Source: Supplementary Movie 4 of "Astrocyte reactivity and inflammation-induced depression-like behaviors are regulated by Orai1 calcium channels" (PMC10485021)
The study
The authors delete the calcium channel Orai1 in mouse astrocytes and test what this does to astrocyte calcium signalling, gene expression, metabolism, brain inflammation and behaviour, including after an intraperitoneal injection of bacterial lipopolysaccharide (LPS), which causes inflammation throughout the body.

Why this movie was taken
It is one of a set comparing control and astrocyte Orai1-knockout mice given saline or LPS. This one is a knockout mouse given LPS about 18-24 h before imaging. Astrocytes express the calcium sensor GCaMP6f (grey, brighter when calcium rises) from a virus with an astrocyte-specific promoter. The view is an acute brain slice, stratum radiatum of hippocampal CA1, by two-photon microscopy at room temperature. The authors analyse soma, primary processes and distal branches separately. Single panel, 1 frame per second, clock printed from 0 to 179 s. The length of the scale bar is not stated for the movie (20 µm in the related figure).

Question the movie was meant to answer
What spontaneous calcium activity does an astrocyte lacking Orai1 show after LPS, where in the cell, and how often?

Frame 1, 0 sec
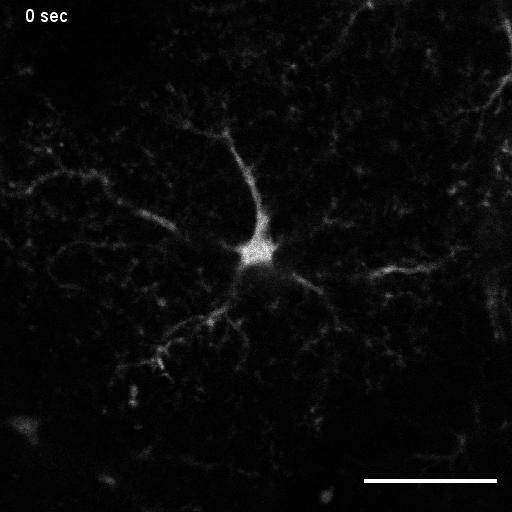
One CA1 astrocyte fills the view: a soma gives off a few thick primary processes, which divide into branches and then into leaflets too fine to resolve, seen only as scattered specks in the surrounding neuropil. In other work, astrocytes raise calcium in two main ways: Gq-coupled receptors, responding to ATP or glutamate, release it from the endoplasmic reticulum through IP3 receptors, and plasma-membrane channels admit it from outside. When the store empties, STIM proteins normally open Orai1, which sustains the signal and refills the store. This cell should lack Orai1, so any activity must rely on store release, other entry routes, or residual refilling. LPS given a day earlier should have made the tissue inflamed, and the movie asks how much spontaneous signalling remains under that drive.

At this moment the soma and the process rising from it give the strongest GCaMP6f signal, with dimmer stretches in the other branches. That probably reflects thicker cytoplasm and more sensor rather than high calcium, and one frame cannot separate the two. Several processes look detached from the soma, probably because they leave the thin optical plane. Neighbouring astrocytes contribute branches at the edges. Only changes over time will reveal calcium events.

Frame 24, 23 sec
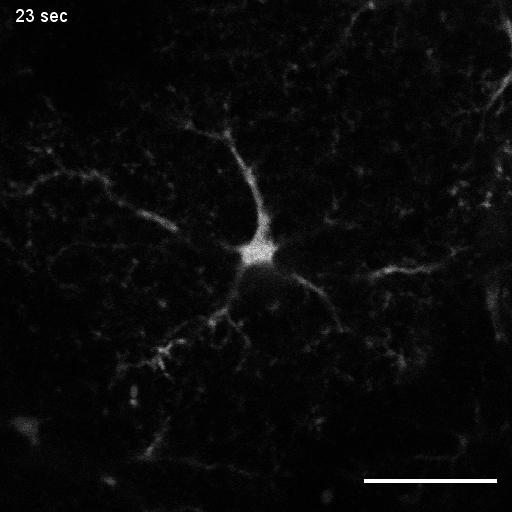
The astrocyte is still signalling without Orai1, starting in its fine branches and once recruiting a primary process. A side twig of the ascending process lights at 11-12 s, dims, and fires again more strongly at 15-17 s. The shaft it joins follows about a second later, more than doubling where the twig meets it at 16-17 s, with little spread toward the fork and a rise of only about a tenth near the soma. The soma does not respond, and the shaft recovers by about 20 s. The twig therefore probably triggered store release in the shaft, which failed before the cell body.

Other events stay local. Terminal twigs of the branch below the soma raise calcium by 4 s and decline after about 17 s. Separate tufts flare in the neuropil at 8 and 12 s, and by 19-23 s others are active to the lower right and in a process near the bottom edge, which may belong to a neighbour.

The scattered timing argues against a wave spreading from the soma. In other work, spontaneous microdomain events draw on mitochondrial calcium efflux and on entry through TRPA1 (PMC8533159). Such sources, or residual store release, could each contribute; the movie cannot separate them.

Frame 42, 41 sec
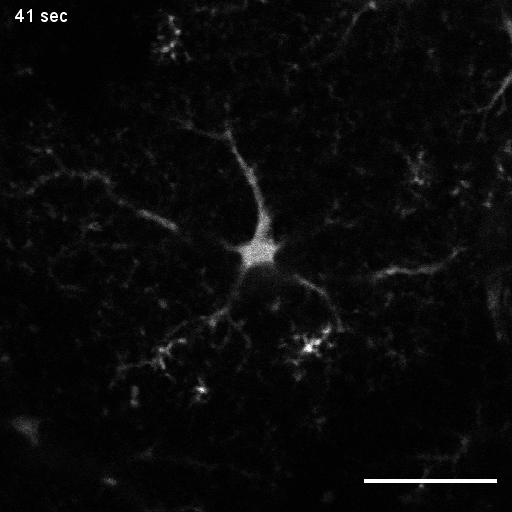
The Orai1-deficient astrocyte now produces its strongest fine-branch event so far. A tuft beside the tip of the lower-right process is faint at 32 s, has a bright core by 35 s, recruits neighbouring branchlets up to the process tip by 38 s, and stays high at 41 s. The parent shaft follows only weakly, rising by roughly a fifth to a third from 38 s, and the soma does not respond. This short spread probably reflects diffusion or calcium-induced release between nearby store sites, weakening where the thicker shaft dilutes and buffers the calcium.

Branchlets further out along this process were active from 23 to 32 s and faded as the tuft rose, so neighbouring twigs behave as separate compartments. The twigs below the soma brighten again modestly around 26 s, suggesting that a site can reactivate, and branchlets beyond the fork of the ascending process flare at 27-29 s without involving its shaft. Other tufts, possibly from neighbours, flare at the top edge, to the left and, by 41 s, well below the soma.

Losing Orai1 therefore does not abolish strong local signals, though without the control movie we cannot say whether they are reduced.

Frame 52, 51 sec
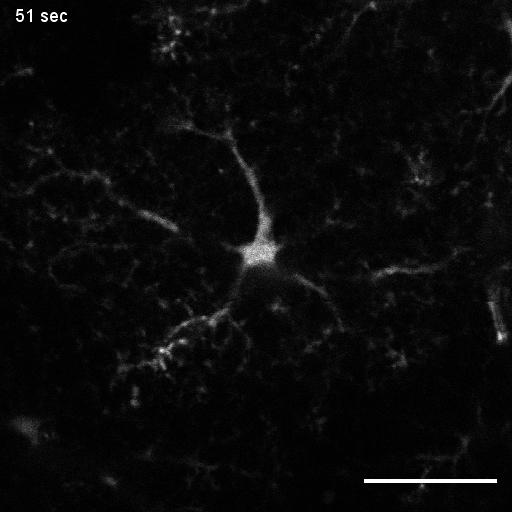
The astrocyte clears calcium from the strong lower-right tuft while another branch becomes active. The tuft holds through 44 s, weakens by 46 s and is nearly back to baseline by 51 s, so the whole event lasts roughly 15 s. GCaMP6f normally turns off faster than this fall, which therefore probably reflects SERCA and plasma-membrane pumps and exchangers working slowly at room temperature. The tuft well below the soma, lit from 41 s, has faded by about 49 s, a shorter event.

The twigs on the branch below the soma stay active, and between 49 and 51 s the thin segment linking them to their branch point brightens, along with some side twigs. Here calcium is starting to reach a larger branch. It may be invasion from the twigs or separate local release; the sampling does not show a direction. The soma remains steady.

At the right edge, a process, probably a neighbour's, rises from 46 s and becomes brightest at its tip by 49-51 s. Its independent timing again suggests local triggers rather than a shared wave.

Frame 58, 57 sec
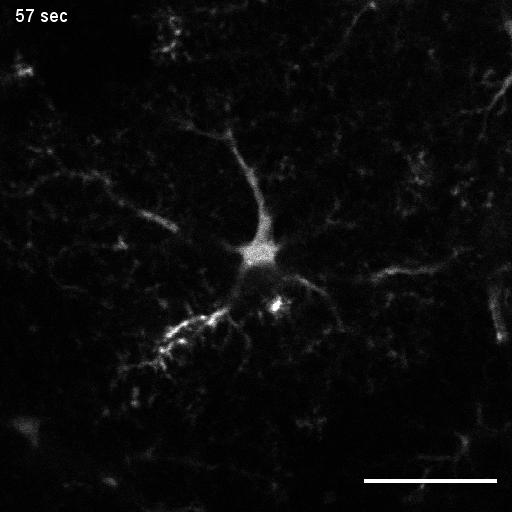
The Orai1-deficient astrocyte now carries its calcium signal into a thicker branch. Below the soma, the segment proximal to the active twigs strengthens to 53-54 s and dims slightly at 55 s. It rises again in its outer part at 56 s, and at 57 s the signal is strong up to the branch point nearest the soma. This second rise runs toward the soma, favouring the invasion suggested earlier, probably by regenerative release along the branch, although local entry could contribute. The stem to the soma rises only weakly, by about a third from 54 s, and the soma shows no distinct event, so the signal largely fails there.

A compact tuft close beneath the soma, quiet apart from a slight flicker at 41 s, ignites abruptly at 52 s, brightens further by about 54 s and holds. It is a separate site from the tuft further down that fired at 41-48 s, so two neighbouring sites are firing independently rather than one site repeating. Another tuft at the far upper left rises from about 54 s as the right-edge process fades, again on independent timing.

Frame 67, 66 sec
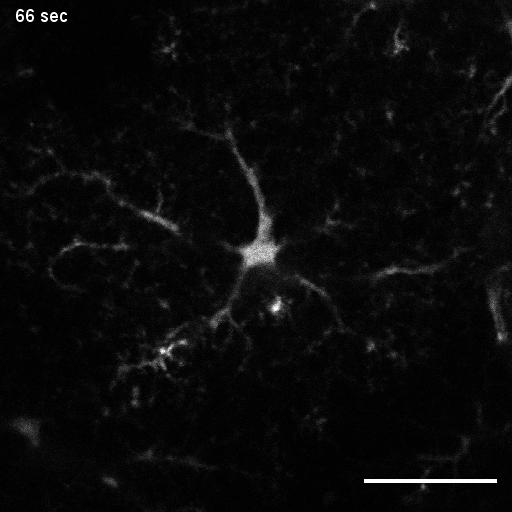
The Orai1-deficient astrocyte clears calcium from the branch below the soma. The thick segment stays strong at 58 s, dims from 60 s and is faint by 66 s. The stem toward the soma is highest at about 58 s, with the peak of the segment, and stays mildly raised to about 65 s, so a weak signal lingers there after the segment has faded. It is probably diluted and buffered, since the soma shows no distinct rise. The terminal twigs remain active after the segment fades, so release or entry there probably continues.

The compact tuft beneath the soma is still high after about 14 s, outlasting the branch event. Elsewhere, a tuft near the lower-right process flares at 63 s and then weakens. At 66 s a long curved process to the left, dark a second earlier, lights in the outer half of its upper arm and around its bend. A twig on the upper-left process and a tuft near the top also rise, so new sites keep activating without the soma.

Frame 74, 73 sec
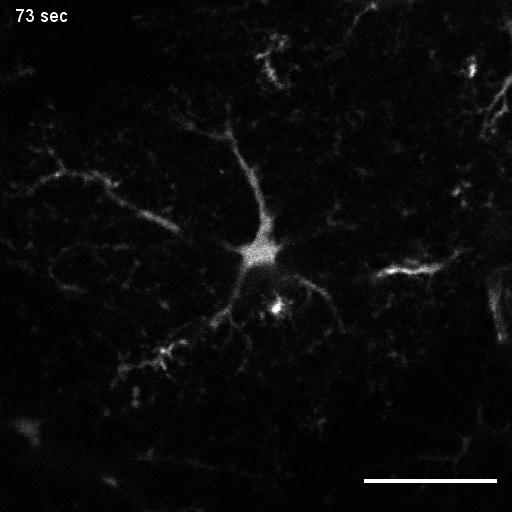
The Orai1-deficient astrocyte field now shows a calcium wave travelling along one process. In the curved process to the left, the outer half of the upper arm, active first, peaks at 67 s and the inner half at about 68 s. The bend then peaks at 70 s and the lower end at 71 s, as the upper arm fades. The signal thus starts partway along and spreads both ways, further outward. Because the trailing part darkens as the front advances, the signal is probably regenerated by successive store sites rather than simply diffusing from one source.

The thick process to the right of the soma, quiet until 71 s, rises abruptly at 72 s with fine branchlets beside it, and strengthens at 73 s. So large processes can still signal strongly without Orai1, although 1 s sampling cannot show whether branchlets or shaft started it. A tuft near the top starts at its upper end at 70 s and extends downward.

The tuft beneath the soma remains high after about 21 s, suggesting continuing release or entry rather than a single discharge. The soma stays steady.

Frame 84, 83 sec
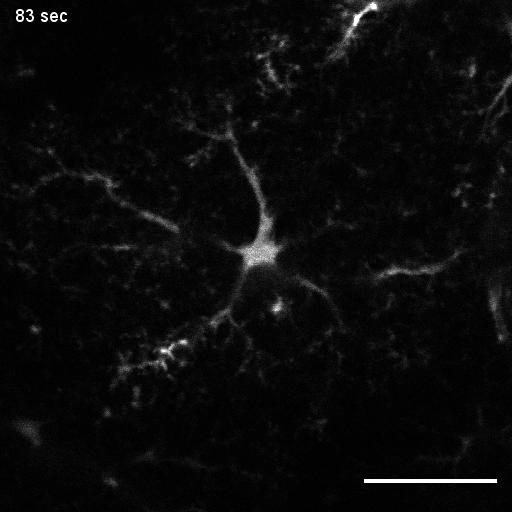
The Orai1-deficient astrocyte shuts down two strong events while calcium rises at new sites. In the thick process to the right of the soma, the signal sags at 74-76 s, rises to a second, slightly higher peak at 77 s, and is modest by 83 s. This large-branch event thus lasts roughly 10 s and probably contains at least two bursts of release. The tuft beneath the soma stays high to about 79 s and then fades after nearly 30 s. That contrast suggests that how long release or entry continues at each site, rather than clearance alone, sets event length.

At the fork of the ascending process, fine branchlets on one side light at 78 s and a neighbouring cluster by 80 s, while the shaft stays steady. This resembles short-range recruitment, though separate local triggers are possible.

At the top edge, a process, probably a neighbour's, is dim at 80 s, rises in its upper part at 81 s and is intense further down by 83 s. The signal probably travels inward from the edge. The twigs below the soma remain active, and the soma still does not join.

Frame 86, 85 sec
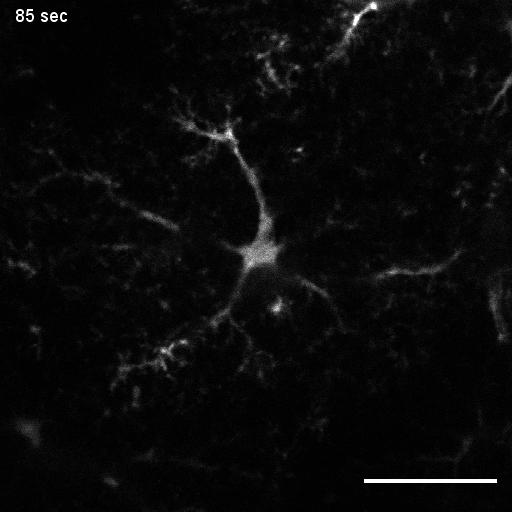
The Orai1-deficient astrocyte now recruits the fork of its ascending process, so activity that had been confined to fine branchlets there involves a larger branch. At 84 s the fork and the branch leading left from it brighten together, and by 85 s the fork is brighter still and the signal extends into the outer twigs. The branchlet cluster just beneath weakens as this happens. Earlier branchlet activity may have triggered store release at the fork, with calcium then spreading outward, but separate local release or non-Orai1 entry could look the same at 1 s sampling. The main shaft shows at most a slight rise next to the fork, and the soma does not follow.

The twigs below the soma remain active; they look weaker at 85 s only because the whole image dims in that frame, the soma included. The tuft beneath the soma keeps a bright core, so its fading so far is only partial. At the top edge, the process stays intense in its outer part while its inner end dims. A small twig far to the left flares at 84 s, and a spot right of the ascending process appears at 85 s.

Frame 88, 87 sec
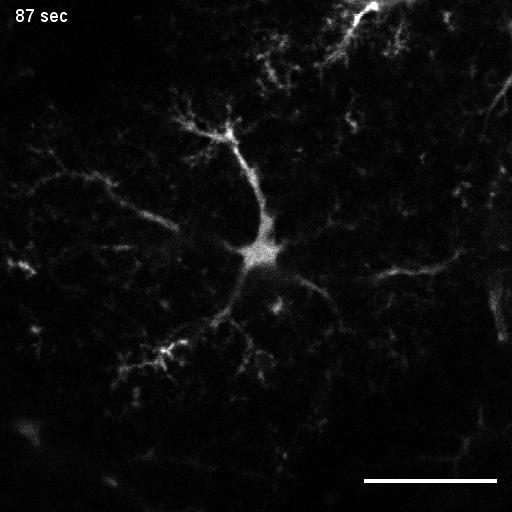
The Orai1-deficient astrocyte now passes the calcium signal from the fork of its ascending process into the main shaft. The shaft just below the fork brightens at 86 s, and by 87 s the rise reaches about midway to the soma, with the fork and left branch still high. This inward order fits successive store release along the shaft, perhaps helped by diffusion. The soma shows no clear rise yet, so whether the signal reaches it remains open.

At the same time the field becomes unusually busy. The inner end of the top-edge process and its branchlets brighten again, tufts beside it appear at 86 s and another below them at 87 s, and twigs far to the left and below the soma are lit too. Roughly a third more sites are active than at 84 s, in places that probably belong to several cells. A shared drive, such as transmitter or ATP, is therefore plausible, although nothing here reports it and coincidence remains possible.

The tuft beneath the soma keeps fading, and the spot right of the ascending process is nearly gone within about 2 s, much briefer than most events here.

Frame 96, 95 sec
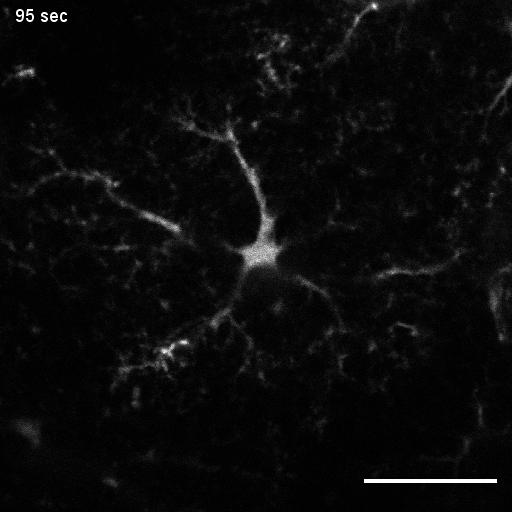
The Orai1-deficient astrocyte ends the ascending-process event before it clearly reaches the soma, settling the question left open at 87 s. At the 88 s peak the signal shrinks step by step: about fourfold at the fork, twofold in the middle of the shaft, about half above baseline further in and only a tenth near the soma, which shows no distinct rise. It therefore probably failed where the widening process dilutes and buffers calcium, although too few active release sites there would look the same. In vivo, some hippocampal astrocyte events likewise start in distal processes and fade before the cell body (PMC11089000), so failure need not reflect Orai1 loss.

The fork then fires again: it falls by more than half to 92 s, nearly doubles within a second at 93 s with its left branch, and is down by 96 s. In that same second the middle of the upper-left process also brightens about twofold. The quiet soma cannot obviously link them, so a shared outside trigger is possible.

To the right of the ascending process, a tuft peaks at about 90-91 s and largely fades by 94 s. Branchlets beside the inner end of the left curved process light at 90-91 s, then fade. The tuft beneath the soma finally subsides, while twigs at the far upper left and lower right switch on by 95 s.

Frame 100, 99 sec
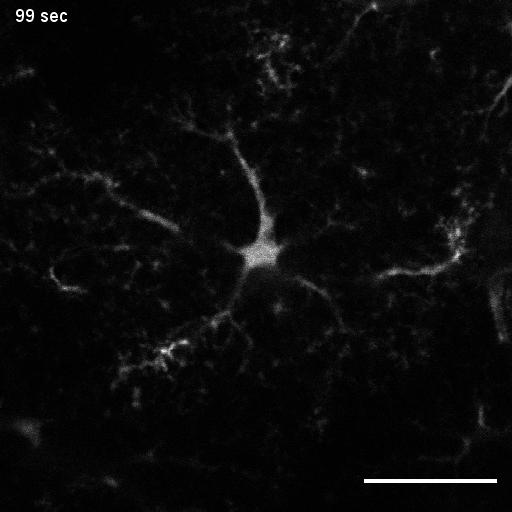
The Orai1-deficient astrocyte now shows branchlets leading a larger process. At the outer end of the thick process to the right of the soma, a tuft of fine branchlets lights at 96 s and intensifies to 98-99 s, while the adjoining shaft rises more gradually, with its outer bend brightest at 99 s. This order, which the 72 s event did not resolve, favours signals that start in fine branches and recruit store release in the shaft. Non-Orai1 entry could supply the trigger. The soma remains steady.

The curved process to the left fires again, but only in part. The bend lights abruptly at 96 s and the lower arm strengthens outward from it through 99 s, while the outer half of the upper arm, which led the wave at 66 s, stays dark. The bend can therefore start its own event, and the lower arm has recovered enough releasable calcium about 28 s after its first peak without Orai1.

The lower-right twig peaks at 96 s, briefly recruiting neighbouring branchlets, and is nearly dark by 99 s. The twigs below the soma stay active, as the far upper-left twig fades.

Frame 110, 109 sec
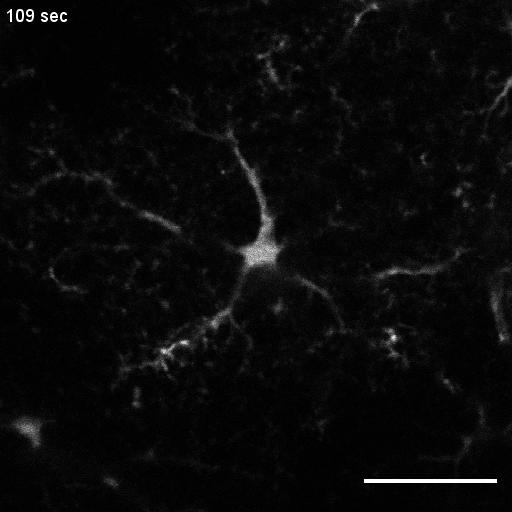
The Orai1-deficient astrocyte ends the event in the thick process to the right of the soma from the outside in. The branchlet tuft weakens from 101 s and is largely dark by 106 s, while the shaft dims more gradually, first at its outer bend. Branchlets thus led both the rise and the fall, perhaps because their trigger stopped and their thin cytoplasm clears quickly. The soma never joins. In the left curved process the lower arm fades after 100 s, but its bend flickers again at 102 and 108 s.

The middle of the ascending shaft brightens by about two-fifths at 101 s and falls back within a few seconds, with little change at the fork, so this process can start a weak event along its length.

Beyond the tip of the lower-right process, branchlets glow by 104 s and form a bright core by 107 s that persists at 109 s, without lighting the shaft. Below the soma, the segment proximal to the long-active twigs gives two weak pulses, near 103 and 109 s. Both are far weaker than at 57 s, consistent with partial invasion from the twigs.

At the lower-left edge, what is probably a neighbour's soma brightens about twofold by 109 s. If that is a calcium rise, somata in this tissue can respond, even though this cell's has not.

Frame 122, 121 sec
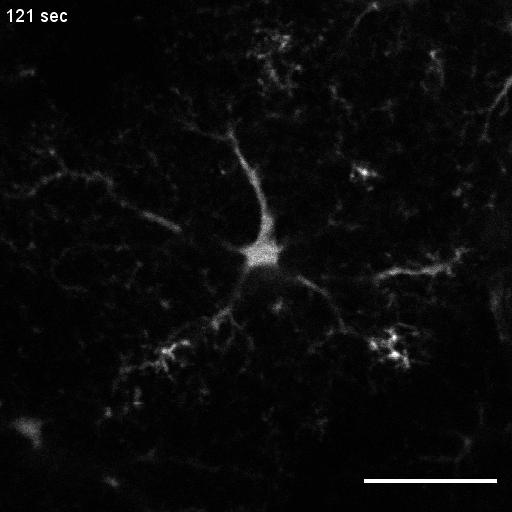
The Orai1-deficient astrocyte keeps starting calcium events in separate fine branches, and the tuft beyond the lower-right process reignites more strongly. That tuft dims by 111 s, regains a bright core at 117 s and by 121 s has recruited surrounding branchlets. Between its two peaks, a cluster at the process tip peaks around 113 s and fades by 119 s, while the shaft rises only slightly. Their separate timing suggests local store release or non-Orai1 entry in each compartment. The tuft well below the soma, last active at 41-48 s, fires again at 113-118 s, and another to the upper left flares at 110-116 s.

In the thick process to the right of the soma, the inner end alone brightens by about half at 110-117 s. At 121 s the outer half lights with its branchlets. One process thus holds at least two initiating regions, so its events need not follow a single recovery cycle.

The invasion below the soma ends by about 111 s, although the twigs stay active. Right of the ascending process, a tuft flickers at 113 s, then brightens again from 117 s. The neighbour's soma peaks at 110-111 s, nearly threefold above rest, and then falls, supporting a transient calcium rise, while this cell's soma stays steady.

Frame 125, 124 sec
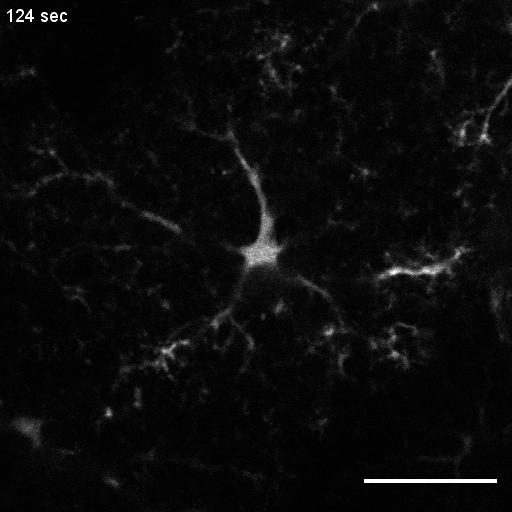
The Orai1-deficient astrocyte builds a third strong event in the thick process to the right of the soma, and the signal probably moves inward along the shaft. The outer part strengthens at 122-123 s, and by 124 s the inner end has caught up and is among the brightest parts. With branchlets leading at 96 s, this again favours an outer origin, with successive store sites recruited toward the soma. The soma stays steady.

The tuft beyond the lower-right process dims from about 123 s, as branchlets on the other side of that process's tip brighten, most clearly at 124 s. The shaft between shows no matching rise, so a separate local trigger is more likely than spread. The tuft right of the ascending process also fades.

Below the soma, a side twig that had been faint brightens along its length from 122 s. At the right edge, the tip of the probable neighbour's process and adjacent branchlets light together at 123 s, too fast to tell which led.

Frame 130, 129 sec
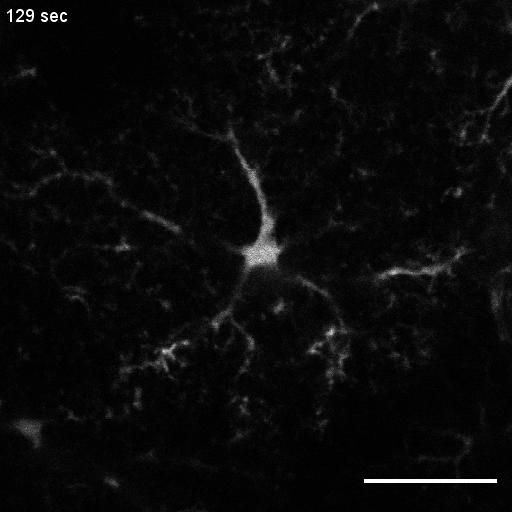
The Orai1-deficient astrocyte now clears calcium from the thick process to the right of the soma, while a weaker signal passes down its ascending process. The thick process stays strong to 126 s, when its outer bend is brightest, then dims from 127 s along most of its length. This decline is more even than the outside-in ending after 99 s, probably because release stops at many sites at about the same time and pumps remove calcium throughout.

The ascending shaft brightens below the fork at 126 s, in its middle at 127 s and faintly near the soma by 127-129 s. The fork barely changes, so this event probably began in the shaft itself and ran inward, again without a distinct somatic rise.

The tuft beyond the lower-right tip fades from about 127 s. On the other side, the branchlets that rose at 124 s persist, and by 129 s another cluster beside them is bright. This looks like short-range recruitment among fine branches, although a shared local trigger is possible; the parent shaft shows no matching rise. The tuft right of the ascending process briefly rebrightens at 125-126 s. A cluster of twigs further below the soma switches on from about 127 s, again independently of it.

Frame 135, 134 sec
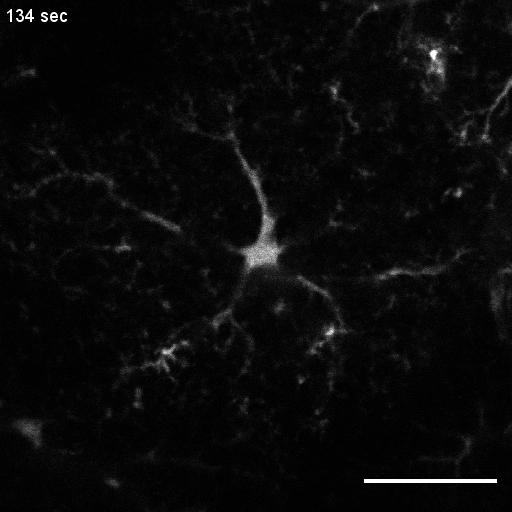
The Orai1-deficient astrocyte now recruits the lower-right process shaft strongly, after it had followed earlier branchlet events at its tip only weakly. The shaft brightens abruptly at 131 s, most strongly in its outer curve. By 132 s its inner part is also bright, while the outer part begins to dim, and the signal weakens along the shaft by 134 s. Because branchlets were active first, they probably triggered store release that travelled inward, although separate local entry or release is possible. The soma again does not follow. A bright core remains at the tip, while the branchlets beyond it fade.

At the far upper right, a tuft, possibly a neighbour's, ignites within a second at 131 s and spreads downward through fine branchlets to 134 s while its core stays intense. This suggests a strong initiating site recruiting nearby release sites. Closer to the ascending process, another twig brightens at one end by 132 s and further along by 134 s. The thick process to the right of the soma continues to recover.

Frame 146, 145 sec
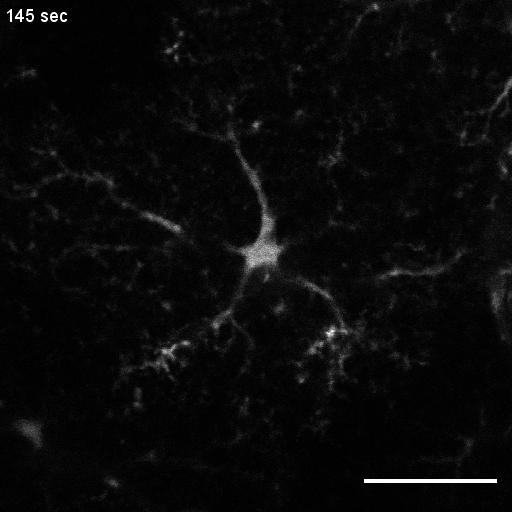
The Orai1-deficient astrocyte reactivates the branchlets at the tip of its lower-right process, about 12 s after that shaft fired. The core there stays only moderately bright to 141 s, intensifies by 143 s with branchlets beyond it, and by 145 s weaker branchlets further out have joined. This outward order suggests a strong initiating site recruiting its neighbours. The shaft follows only weakly at 143-146 s, rising by a third to a half in its middle and outer parts, where at 131 s it more than doubled. Its IP3 receptors or stores may not have recovered, or the trigger may be too weak. The soma stays steady.

Elsewhere, calcium is cleared from the far upper-right tuft: its core stays intense to 138 s and is almost gone by 143 s, so that event lasts roughly 10 s. Below it, the right-edge process brightens briefly at 135-136 s, and a separate tuft peaks around 138 s, then fades. A new tuft above the ascending process's fork lights by 143 s. These staggered timings again favour local triggers over a shared wave.

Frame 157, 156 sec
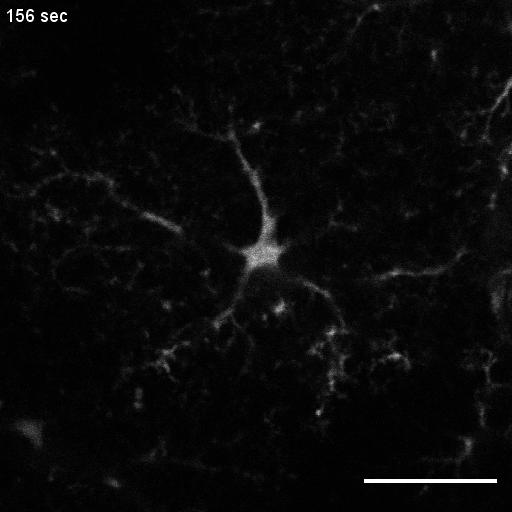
The Orai1-deficient astrocyte clears one branchlet event at the tip of its lower-right process, then launches another that travels away from the soma. The core and its side branchlets dim by 149 s. A different branchlet chain brightens from 152 s, its middle part is strong by 154 s, and a spot at its far end lights by 156 s. This outward progression probably reflects successive store release, although local non-Orai1 entry could help. The parent shaft and soma do not join.

The tuft beneath the soma rises gradually from about 147 s, unlike its abrupt ignition at 52 s, perhaps because a weaker source is sustained. Beyond the lower-right process, a separate tuft peaks near 150 s and remains active. Further right, branchlets, probably a neighbour's, join by 156 s.

The long-active twigs below the soma fall after 145 s to their lowest level so far at about 155 s, so their drive is not constant. The thick process to the right of the soma stays quiet.

